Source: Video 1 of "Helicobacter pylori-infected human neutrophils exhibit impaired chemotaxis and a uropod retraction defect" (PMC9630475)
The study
The authors isolate neutrophils (PMNs) from the blood of healthy adult volunteers, leave them untreated or infect them with the stomach bacterium H. pylori, and compare how the cells behave in gradients of chemoattractants.

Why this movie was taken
It is the uninfected control at the 4-hour time point, identified from the file name and supplementary list; no label is printed in the frames. Cells were kept 4 h at 37°C without bacteria, washed, and loaded into the top chamber of one channel of an EZ-TAXIScan live imaging device. The chemoattractant fMLF (1 µl of 1 µM) was injected into the bottom chamber to form a gradient. There is a single light-microscopy view with no fluorescent marker described. Each channel was imaged 3 times per minute (about 20 s apart) for 60 min, which fits the 181 frames. No scale bar or clock is visible. The paper does not label the dark shapes or lines in the frame.

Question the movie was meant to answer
How do uninfected neutrophils behave over an hour in an fMLF gradient, in position, speed, direction and shape?

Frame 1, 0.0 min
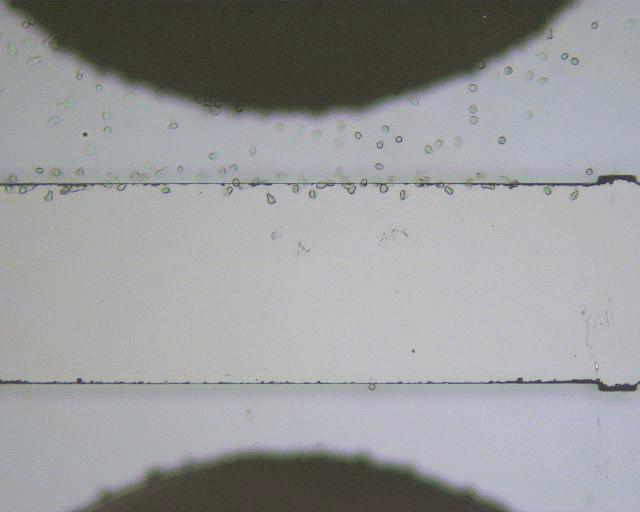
Human neutrophils are gathered at the start of a chemotaxis track, and a few have begun to enter it. The pale band between the two dark edges is probably the shallow EZ-TAXIScan terrace joining the cell chamber to the fMLF chamber; the large dark arcs are probably loading ports.

fMLF mimics the formylated peptides bacteria release. From other work, neutrophils sense it through FPR1, a Gi-coupled receptor spread over the whole surface. A small front-to-back difference in receptor occupancy is amplified through PI3K and Rac into Arp2/3-driven actin growth at the front, while RhoA and myosin II contract the rear. The movie tests how well uninfected cells, after 4 h in culture, polarize, hold direction and keep speed up this gradient.

Many cells in the loading chamber are still round and probably unpolarized. Others crowd the near edge, and about a dozen or more sit just inside the terrace, some elongated or wedge-shaped, which suggests early polarization. Loading may have put cells at this edge, so their position alone does not prove attraction. The middle of the terrace holds no clear cells, only a few faint flecks, one group forming an arch, and a small dark particle, so none of these was left by cells crossing later. One round cell lies at the far edge, but a single frame cannot say whether it migrated there or was carried by flow.

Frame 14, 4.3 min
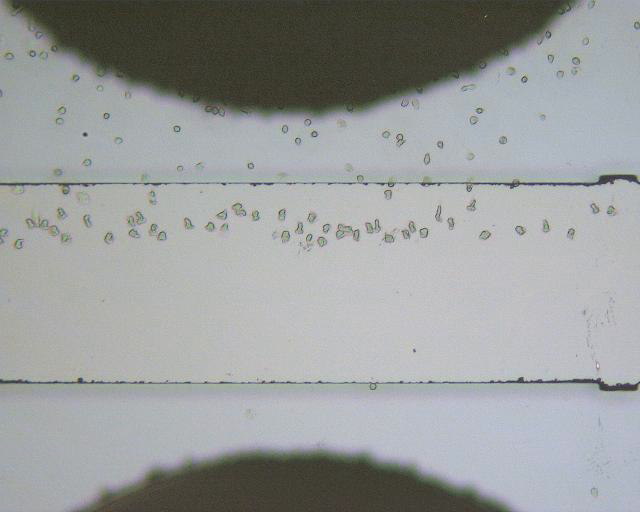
The neutrophils have become a migrating population: about 50 have left the near edge and are crawling toward the fMLF side as a loose band, its leaders more than a quarter of the way across. Advance begins within the first minute and stays fairly steady. If the terrace is the usual 260 µm or so, the leaders average roughly 15 µm/min, normal for neutrophils. Cells change shape and shift relative to neighbours while many chamber cells stay round and the far-edge cell stays put, which favours active crawling over flow and strengthens the case for attraction.

Many cells first lie stretched along the edge, then turn wedge-shaped or elongated along the track. This fits Rac-driven fronts reorienting up-gradient while myosin retracts the rear. The band probably reflects a shared start and a similar gradient across the track; LTB4 relay could contribute but is untested here. Only a few newcomers follow, perhaps because fMLF is weaker or shallower in the chamber.

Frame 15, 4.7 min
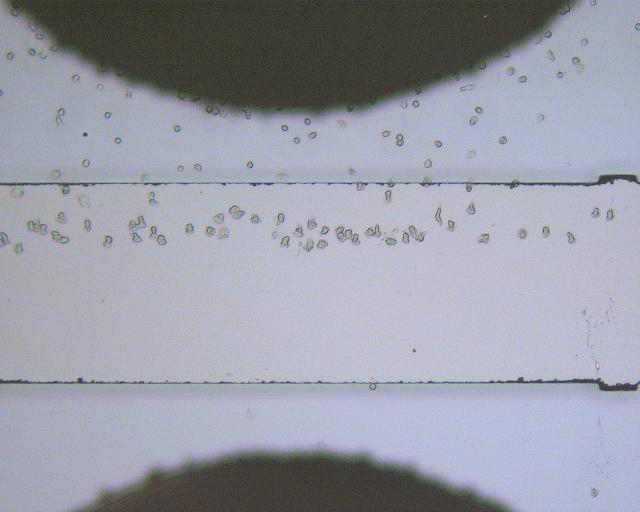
The neutrophils keep climbing the fMLF gradient, with direction holding better than shape. Over these 20 s most band cells advance about 4 to 8 µm (assuming a 260 µm terrace), or roughly 12 to 24 µm/min, with little sideways drift. Step size varies between neighbours: one long, thin cell near the rear barely moves while others gain most of a cell length, which uniform flow would not produce.

Several cells change outline as they go. Some compact or wedge-shaped cells broaden, and others draw in. This fits fronts that are rebuilt repeatedly, with Rac and Arp2/3 spreading a lamellipod and myosin II then pulling up the rear, while the receptor-level bias keeps steering it up-gradient. Touching cells also rearrange, so contacts do not visibly stall the band.

One chamber cell crosses the near edge onto the terrace, and a few others there shift or lose their roundness. Recruitment therefore continues as a trickle, and the chamber cells are not all inert.

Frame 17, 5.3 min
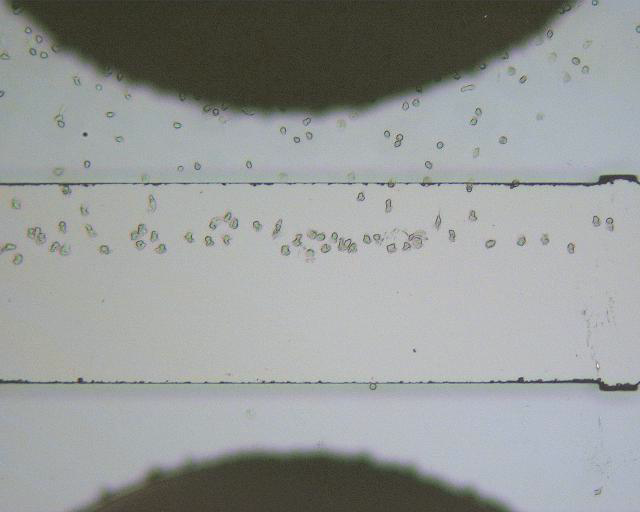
The neutrophils are sustaining directed migration: most band cells gain roughly 9 to 15 µm toward fMLF in 40 s (assuming a 260 µm terrace), or about 14 to 22 µm/min, with little sideways drift. The long, thin rear cell noted earlier was slowed rather than stuck, because it now advances by several micrometres and becomes spindle-shaped, with a thicker middle. Probably its front kept extending while its rear released slowly, a step that depends on RhoA, myosin II and loss of adhesion.

Cells in contact still steer independently. One compact group beside the arch of faint flecks loosens into separate outlines, with a thin curved rim above them, probably membrane spread or stretched from one of these cells. The flecks are a separate matter: they marked the surface before the band arrived.

The newcomer that had just crossed the near edge moves at about the band's pace, so late entry has not impaired its crawling. Several chamber cells change outline with little net advance, while others stay at the edge, suggesting motility without a strong directional cue there.

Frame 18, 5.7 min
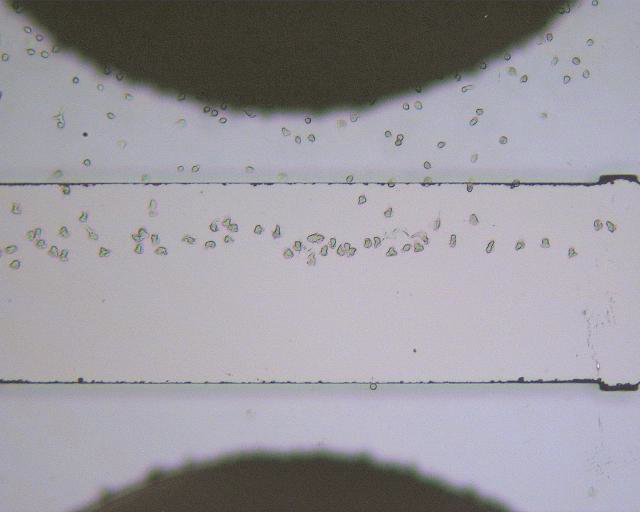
The neutrophils keep climbing the gradient at an unchanged pace, and two neighbours show opposite phases of the crawling cycle. Most band cells gain about 4 to 9 µm in 20 s (assuming a 260 µm terrace), or 12 to 27 µm/min.

A long cell near the band's middle pulls its rear in by about 6 µm and becomes a compact wedge while its front scarcely moves, as myosin II-driven retraction would produce. The spindle-shaped laggard does the reverse: its body slides forward a few micrometres while its thin tail tip stays put, supporting slow rear release. A leading cell lengthens into the space where a faint fan, probably a lamellipod, lay ahead of it.

Two touching cells now share one broad outline, probably overlapping rather than fused. The thin curved rim holds its place for these 20 s but now joins the side of one cell, so it is more likely that cell's spread or trailing membrane than shed material. No new cell clearly enters the terrace, although one chamber cell nears the edge.

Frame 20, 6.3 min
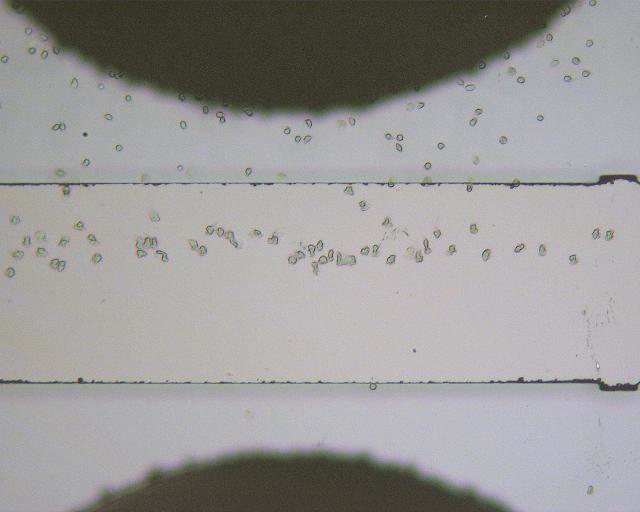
The neutrophils keep climbing the gradient without slowing, and their leaders are now a little over 40% of the way across the terrace. Most gain roughly 9 to 15 µm in 40 s (assuming a 260 µm terrace), or 14 to 22 µm/min. A few advance only about 4 to 7 µm, again showing that each cell crawls at its own pace.

Two elongated cells at the band's rear, probably including the earlier laggard, move forward and become more compact. This fits completed rear release by myosin II contraction and loss of adhesion.

A broad outline in the band's middle separates into two cells that both move on, supporting overlap rather than fusion, while a nearby pair stays pressed into one broad shape. Another cell fades to a pale patch, probably by flattening.

The chamber cell that had neared the edge crosses and broadens into a wedge on the terrace, consistent with rapid polarization. Recruitment is still a trickle, with most chamber cells round or oval and making little net advance toward the terrace.

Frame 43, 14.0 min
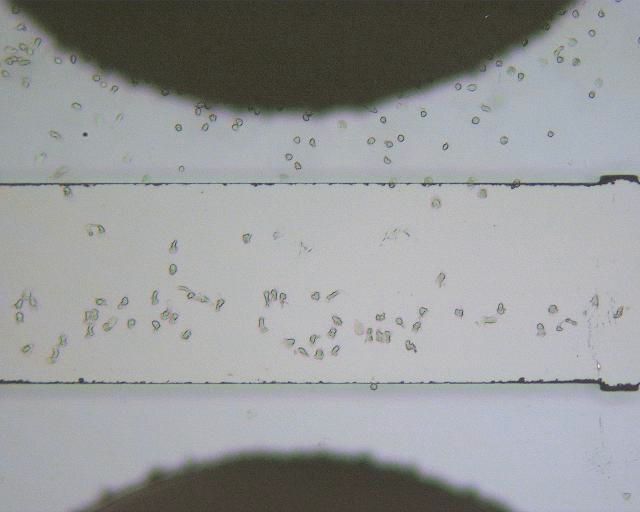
The neutrophils hold a persistent climb up the fMLF gradient. Over nearly 8 min the leaders go from a little over 40% to about 85% of the way across, averaging roughly 14 µm/min (assuming a 260 µm terrace). There is no stall or mass reversal, although progress may ease slightly late on. Sustained polarity despite repeated rounding, wedging and elongation suggests FPR1 signalling is not desensitizing enough to halt them.

The tight row near the band's middle loosens as individual speeds diverge. Two late entrants reach the band's rear after averaging about 15 to 18 µm/min, and another that enters near 10 min keeps a similar pace, so delayed entry still does not mean poor motility. Several cells remain parked at the near edge, suggesting unequal responsiveness or adhesion.

The arch of flecks and its neighbouring marks come back into view unchanged once the band has passed. They predate these crawlers, which neither shed nor displace them. The dark particle farther on also lay still until now, but one leader has just reached it and touches it with its side. No band cell has yet reached the far edge.

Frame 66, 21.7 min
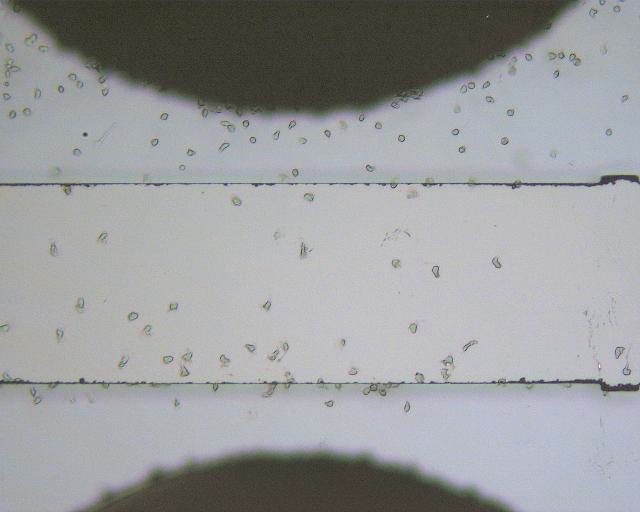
The neutrophils are finishing their climb: leaders reach the far edge at about 16.7 min, and by 18 min a row of band cells is there or crossing toward fMLF. The terrace thins as they leave. Visible crossers mostly linger within about 30 µm of the edge, perhaps because the mixed fMLF there gives little directional cue; others may have moved out of focus.

Pace now differs more between cells. A late straggler averages only about 8 µm/min (assuming a 260 µm terrace), two followers about 12, and one newcomer about 20. Slower cells still head up-gradient, so speed weakens before direction does. A flattening gradient, higher receptor occupancy or partial desensitization could each contribute, but the fast newcomer argues against uniform loss of the cue.

The leader that touched the dark particle takes it along: within about a minute the particle sits at the cell's rear, and it is then towed almost to the far edge. Surface cargo probably moved back to the uropod, where other work finds PSGL-1 and flotillins gathering (PMC2671458), although a sticky rear could simply have snagged it. By contrast, a newcomer crawls over the old arch of flecks without shifting it. Recruitment continues one cell at a time, while several near-edge cells stay parked.

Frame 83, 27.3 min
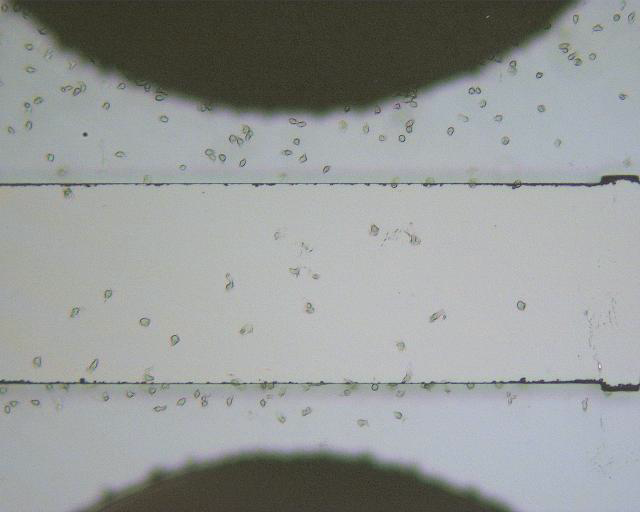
The neutrophils' first wave has finished its climb, leaving a thin stream of independent followers. The crowd before the far edge crosses by about 25 min, and cells now lie up to about 50 µm beyond it (assuming a 260 µm terrace), up from about 30 µm, so they disperse gradually rather than stopping at the exit.

Followers mostly head up-gradient, averaging about 10 to 19 µm/min. One, about two-thirds of the way across, broadens sideways and backs up about 16 µm between 21.7 and 25.3 min, then resumes at about 13 µm/min, so it loses its bias and then rebuilds a front aimed at fMLF. A newcomer entering around 24 min makes about 18 µm/min, so a usable cue persists and the thinning reflects scarce recruitment. Several near-edge cells remain parked.

Near the old flecks, a cell that came in alone is drawn out sideways at about 26 min into two bodies joined by a strand; by 27.3 min they are nearly 30 µm apart. Probably two fronts pulled in different directions without either being withdrawn, stretching the cell between them. Contact with the marks may have helped, but other cells cross them intact.

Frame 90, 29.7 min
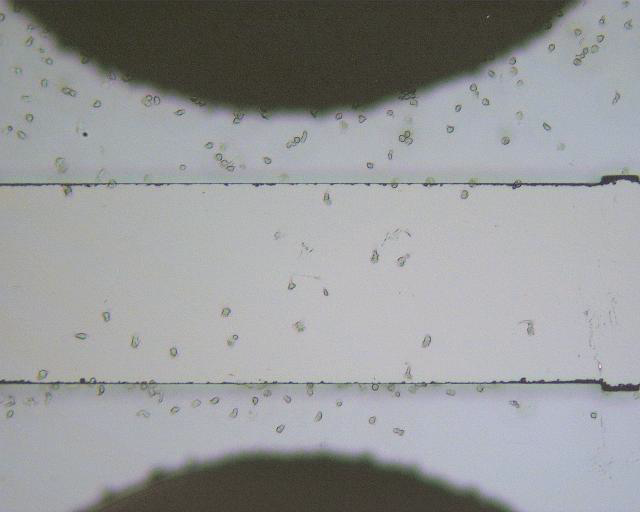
The neutrophils keep climbing as individuals, and the two bodies drawn from one cell now crawl side by side with a thin thread between them. Both advance about 20 µm (assuming a 260 µm terrace), only 8 to 9 µm/min, while the thread creeps forward several micrometres behind them and still reaches each one faintly. It is therefore a tether rather than residue on the surface. The bodies cover roughly three-quarters and a little over half of a neighbour's area, as expected if one cell is tearing into two motile pieces; in other work neutrophil fragments lacking a nucleus can still chemotax. A hidden second cell is less likely, because only one outline of ordinary size entered.

Another crawler nearer the exit trails a similar thin strand sideways from its rear after it broadens and narrows, probably a tail slow to release. A neighbour moves off from the old arch of flecks with a small knob at its back.

Most other followers make about 11 to 18 µm/min, though a few slow to about 7 nearer the exit. Two newcomers enter late, one at roughly 20 µm/min, so the entry-side cue persists.

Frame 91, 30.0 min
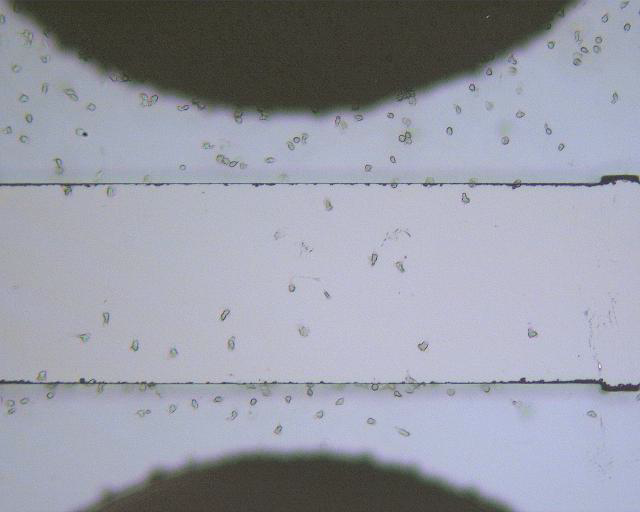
The neutrophils keep crawling up-gradient one by one, and rear release is the clearest step here. In 20 s most mid-terrace followers gain about 4 to 8 µm (assuming a 260 µm terrace), or 11 to 25 µm/min. Several closer to the exit barely advance, so progress there remains uneven.

One crawler beside the arch of flecks moves on about 7 µm, while a small knob at its rear lags and now looks like a separate dot. The knob itself follows by about 4 µm, so it is probably the tip of a uropod held by a tether too thin to see. Another crawler draws up into a compact wedge, and the sideways strand at its rear is no longer visible, as expected if this strand was an attached tail that has now been retracted. In other work, neutrophils need filamin-A, RhoA and myosin to pull in such tails (PMC3808352). The thread between the two small bodies persists as both advance about 4 µm.

One more cell completes its crossing onto the terrace, and the most recent central entrant is among the fastest, so the cue still works on new arrivals.

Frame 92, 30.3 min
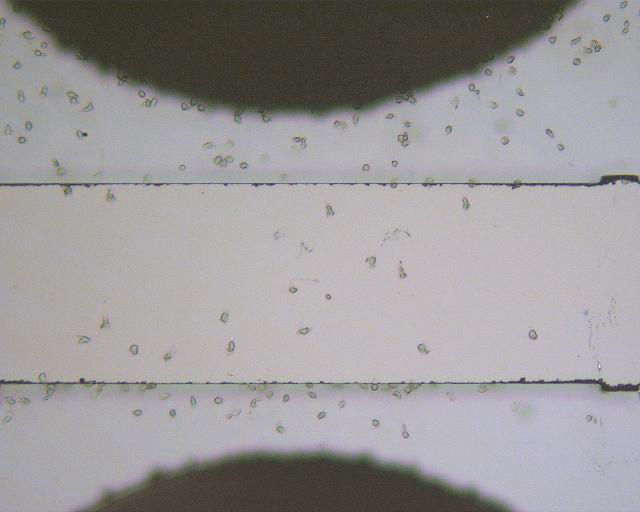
The neutrophils keep climbing toward fMLF, and the crawler beside the arch of flecks shows that its tail is still attached. As it advances about 7 µm (assuming a 260 µm terrace), the small dot behind it moves a similar distance and swings into line, now joined to the body by a tapering stalk. This is a knobbed uropod on a thin tether, probably pulled forward by myosin II once its adhesion gave way.

Its neighbour shortens from an elongated shape into a broad one and shifts slightly sideways, probably between protrusions. The two small bodies both round up and gain only about 2 to 4 µm while their thread barely moves, so they slow together but remain separate bodies.

Recent entrants make about 6 to 8 µm, or 20 to 25 µm/min, whereas many cells nearer the exit make 0 to 4 µm. Advance therefore again weakens toward the fMLF side, consistent with a shallower gradient or higher receptor occupancy there.

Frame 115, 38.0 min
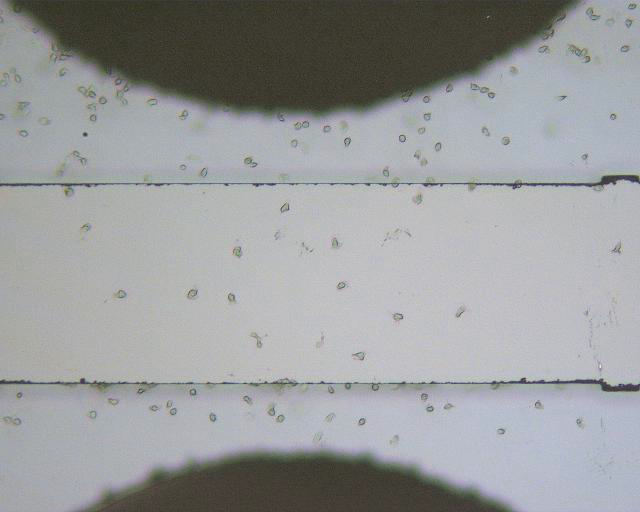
The neutrophils keep streaming toward fMLF, and the thread between the two small bodies behaves as an elastic tether. As they advance about 55 to 70 µm (assuming a 260 µm terrace), it is stretched into an arch joining both and dragged forward. Between about 35 and 36 min it lets go of the smaller body, leaves a long knobbed tail on the larger one, then mostly shortens by about 37.5 min, probably through myosin II contraction. The larger body crawls at about 5 to 11 µm/min while tethered and nearly 14 along its path after release, when it also veers sideways; the smaller stays near 8. Tether drag therefore accounts for some of the larger body's slowness but not the smaller one's, which fits a cell pulled into unequal motile pieces.

About eight cells join the terrace, slightly faster recruitment than before. Two that enter near 33 min average about 26 µm/min and others 18 to 20, so the cue remains strong near entry. Earlier followers make about 9 to 18, and some slow mid-terrace. Some cells stay parked at the near edge throughout.

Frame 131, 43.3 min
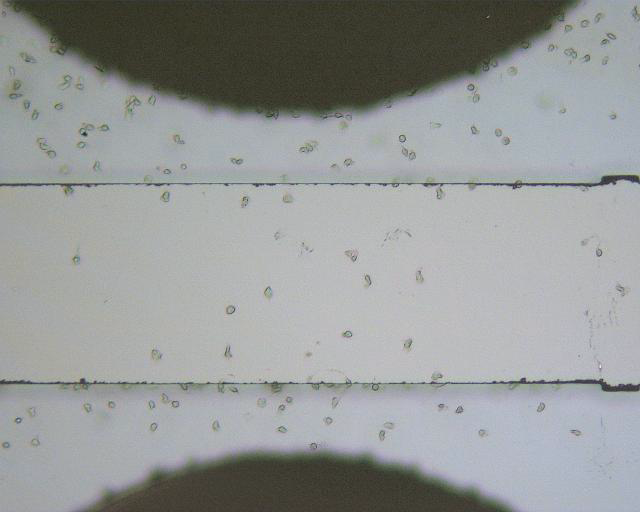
The neutrophils keep up their climb toward fMLF, but two cells show that crawling and steering can separate. A mid-terrace follower first advances at about 18 µm/min (assuming a 260 µm terrace), then after 40.7 min drifts sideways about 30 µm with no net up-gradient gain. Another near the exit slides about 40 µm sideways by 39.7 min. Their actin engines still run, so probably a new front wins temporarily where the gradient is shallow or receptors are nearly saturated.

Others keep direction: recent entrants average 18 to 21 µm/min, while a cell nearer the exit makes only about 6 to 7.

Two more cells are drawn into tethered bodies. At one end of the track, a newcomer bends into a crescent at 40.7 min and by 41.7 min is two outlines, one pale, joined by a curved strand. Near the exit, a single cell stretches sideways at 41.3 min, and within two minutes a small bead hangs from it on an arch about 45 µm long. The smaller body of the first pair, now free, stalls by about 41 min and leaves a faint spot behind it, as a piece with limited reserves might.

Four cells enter nearly together in the last minute, so recruitment continues, while some near-edge cells remain parked.

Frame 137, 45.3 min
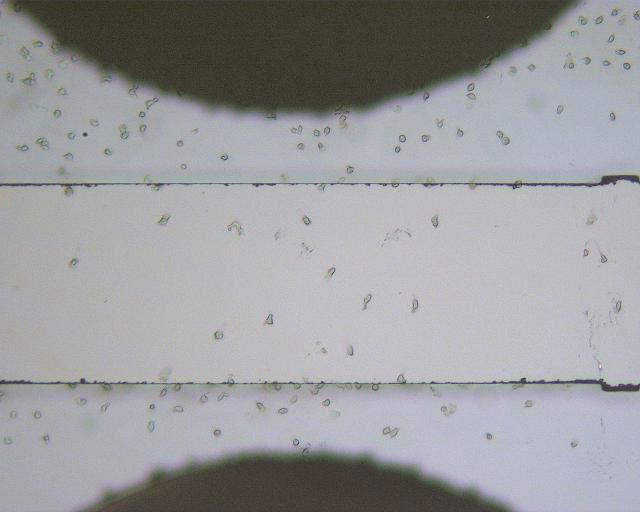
The neutrophils keep climbing toward fMLF, and one mid-terrace cell shows how steering can be settled. It briefly forks into two lobes at 43.7 min, is compact again on one side within 20 s, then advances while veering, gaining about 22 µm up-gradient and 27 µm sideways (assuming a 260 µm terrace). Probably two Rac-driven fronts competed and the loser was withdrawn, unlike in the cells that stretched into tethered bodies. A recent entrant now has a similar forked outline, still unresolved.

The four cells that entered together average about 15 to 19 µm/min, though one also drifts sideways. Several cells in the exit half make 17 to 22, and one of the fastest reaches the far edge; others make about 11 to 12. In these two minutes, differences between cells therefore matter as much as distance from fMLF, although over most of the movie cells near the exit have been slower on average. One distant follower, with a thin trailing line, gains only about 6 µm, perhaps held by its rear.

The end-of-track pair stays joined by an arched strand and advances slowly, which favours a tether. Another cell enters behind it, and recruitment continues.

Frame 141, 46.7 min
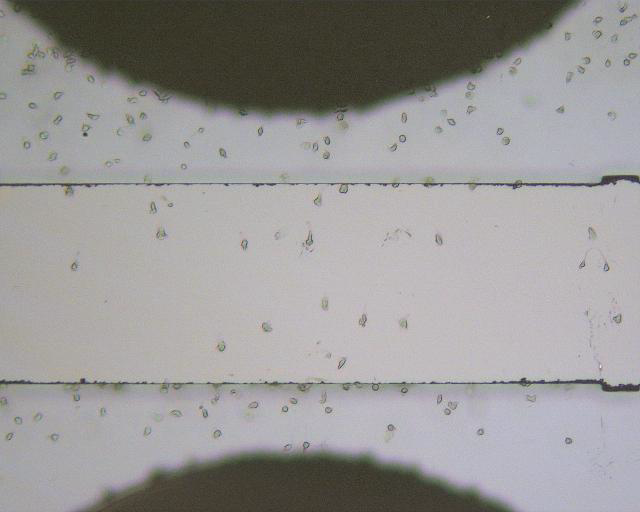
The neutrophils keep climbing toward fMLF, and the recent entrant with the forked outline resolves as the earlier one did: within 20 s it is compact on one side, then gains about 22 µm in all (assuming a 260 µm terrace). This again fits one Rac-driven front suppressing its rival.

A mid-terrace cell makes about 31 µm/min in steady steps, the fastest followed so far, while a neighbour nearer the exit makes about 7. Most others make 11 to 20, so individual differences, not position alone, set pace. One follower stretches a long rear as it reaches the old flecks but keeps advancing, so they do not block it. The distant, lined follower gains only about 4 µm.

The end-of-track bodies diverge from about 24 to 31 µm apart, each tapering into the arch between them, which strongly supports a tether. The opposite outcome to the forked cell appears just inside the near edge: a newcomer that was one outline at 45.3 min bends into an arch by 46.0 min and then pinches a small round body off to one side. Probably neither front was withdrawn, so the cell was pulled apart. Two more cells enter centrally.

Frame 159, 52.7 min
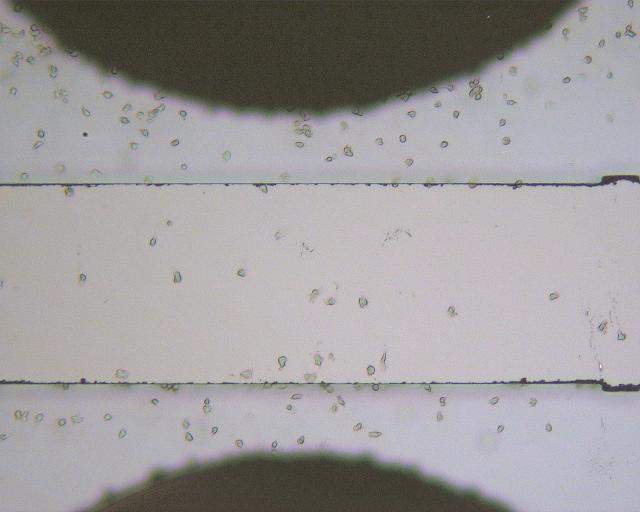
The neutrophils still climb toward fMLF, but the exit zone is becoming disorderly and recruitment has almost paused. A cell appears at the far edge, crawls back nearly 50 µm into the terrace (assuming 260 µm) by about 50 min, then turns and returns. Another arrives at about 25 µm/min, then slides sideways just short of the exit for three minutes. Receptors near saturation, or a flat local gradient, probably leave their fronts poorly steered there; the turn back suggests the cue is readable deeper in.

Two central entrants average about 20 to 25 µm/min and catch a slower cell; all touch briefly, then separate. Others make only 6 to 15. The newcomer that pinched off a small body makes only about 4 to 5, with that body lagging behind it and a thread faintly visible between them at 48 min, so the pair is probably held back by its tether.

The end-of-track bodies close from 31 to about 16 µm between 46.7 and 48.3 min as their arch fades, and by about 49.7 min they share one irregular outline. They then advance at about 18 µm/min, more than twice their tethered pace, as expected if the tether contracted and the parts stopped pulling against each other. They part and touch again on the way, so they may overlap rather than be fused. The entry quarter is nearly empty, with one cell just at its edge.

